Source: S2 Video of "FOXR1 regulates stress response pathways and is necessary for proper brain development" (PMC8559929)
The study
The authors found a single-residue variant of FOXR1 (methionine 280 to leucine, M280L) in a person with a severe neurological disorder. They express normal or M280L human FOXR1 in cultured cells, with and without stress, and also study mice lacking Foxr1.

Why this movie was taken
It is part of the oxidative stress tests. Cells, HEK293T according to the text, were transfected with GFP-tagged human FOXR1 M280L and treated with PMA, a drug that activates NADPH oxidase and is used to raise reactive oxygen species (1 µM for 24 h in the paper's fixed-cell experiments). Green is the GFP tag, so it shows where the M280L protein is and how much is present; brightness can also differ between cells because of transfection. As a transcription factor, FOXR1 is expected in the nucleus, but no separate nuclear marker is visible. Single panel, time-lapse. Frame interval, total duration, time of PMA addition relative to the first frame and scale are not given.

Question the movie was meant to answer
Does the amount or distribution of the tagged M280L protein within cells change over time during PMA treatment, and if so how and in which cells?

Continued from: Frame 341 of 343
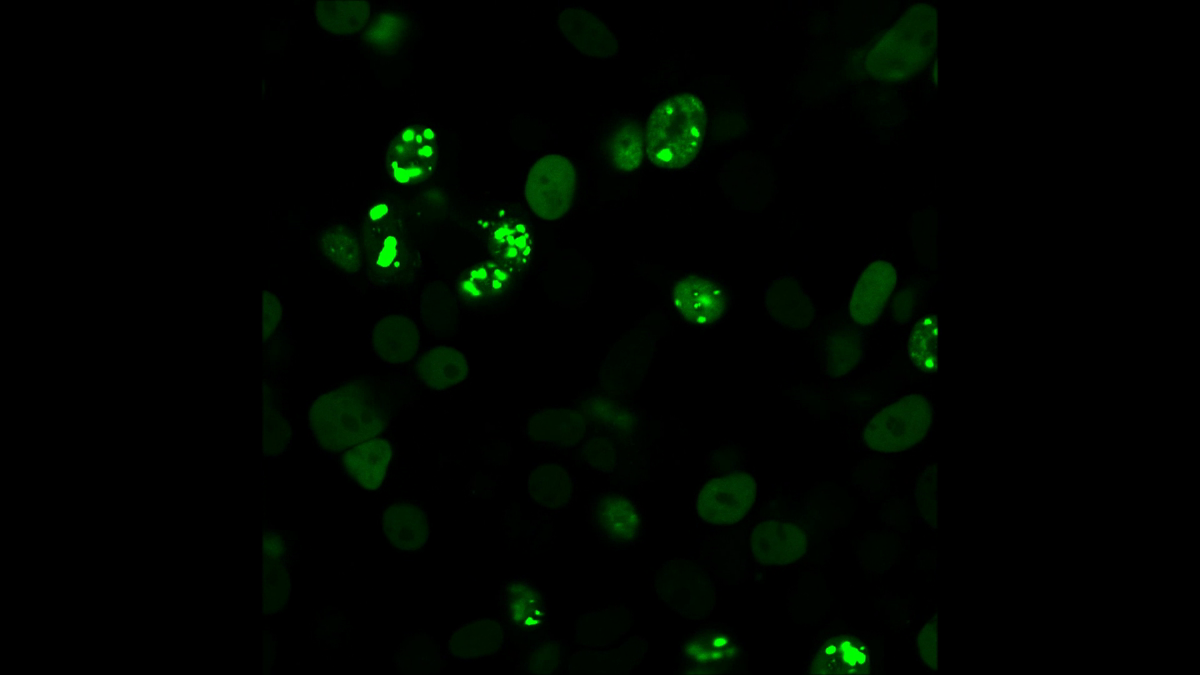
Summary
HEK293T cells make GFP-tagged FOXR1 M280L and concentrate it in their nuclei, presumably by import and DNA binding. At frame 1 most nuclei are even with nucleolus-like gaps, though one is already granular. A growing subset then moves M280L from the diffuse pool into specks and clumps: strongly clustered nuclei number 0 of 31 at frame 1, 9 of 35 at frame 58 and about 17 of 40 by frames 250-290. Fewer, larger foci replace many small ones.

Two cells divide. At the upper right, an unclustered nucleus opens by frame 24, M280L stays on a chromosome-like plate, and two daughters separate by frame 96; both later show bright nuclei without large foci. The clumped cell near the centre fills with haze at frame 63 and divides at frames 111-125. Its daughters rebuild nuclear zones by frames 139-168, and discrete dots are clear in the right one by frame 192, some outside the presumed nucleus.

Two foci join in the formerly rod-shaped nucleus at frames 206-226, and the product stays elongated or two-lobed to frame 341. Other foci only pack together, so the material is probably gel-like or aggregated. The file holds only about 72 distinct time points and gives no interval, so rates in hours are unknown.

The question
The movie answers partly. Distribution clearly changes: in a subset of cells, M280L goes from an even nuclear pool into foci that coarsen (compare frames 1, 43, 125, 192 and 269). Most of it stays nuclear; the clear spreads into cytoplasm accompany the two divisions. One speckled nucleus at right loses its specks (139-226) and stays even, so early clustering may reverse.

Amount also appears to rise in many cells. Several nuclei that stay in view gain signal, from about 1.4-fold in one smooth nucleus to more than 2.5-fold in some that cluster, and the rise precedes clustering in several. The faintest nuclei stay flat, so a change in detection does not explain it. Focus contributes, and continued expression after transfection is the simplest cause. The movie cannot assign either change to PMA or to the variant: it has no untreated or normal-FOXR1 comparison, and PMA timing is unknown. The study's CO2-stress movie shows similar clustering, so it is not specific to PMA.

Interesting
1. M280L level seems necessary but not sufficient. None of 15 tracked nuclei that stayed dim clustered, while 23 of 30 that became bright did; some of the brightest stayed smooth. This would fit a concentration threshold shifted by local oxidant level, cell-cycle stage or chaperone capacity. I am fairly sure of the pattern, but not of its cause. Tracking single cells with calibrated GFP, a redox sensor and a cell-cycle reporter would test it.

2. Division does not by itself trigger or erase clustering. The clumped cell loses most large foci, yet its daughters cluster again, while the unclustered cell's bright daughters do not. Residual clusters passed to daughters might act as seeds. In the unclustered cell, M280L on mitotic chromosomes suggests it can still bind chromatin, as FoxA1 does [PMC3600745]. Confidence is moderate, with one cell of each kind and no chromatin marker. Labelled histone and lamin in three dimensions would test it.

3. Foci sometimes join but scarcely round up, suggesting slowly relaxing or hardening material. Confidence in slow relaxation is moderate, but low for gel versus misfolded aggregate. Photobleaching recovery, chaperone or ubiquitin staining, and detergent solubility could separate these, alongside normal FOXR1, GFP alone and untreated cells.

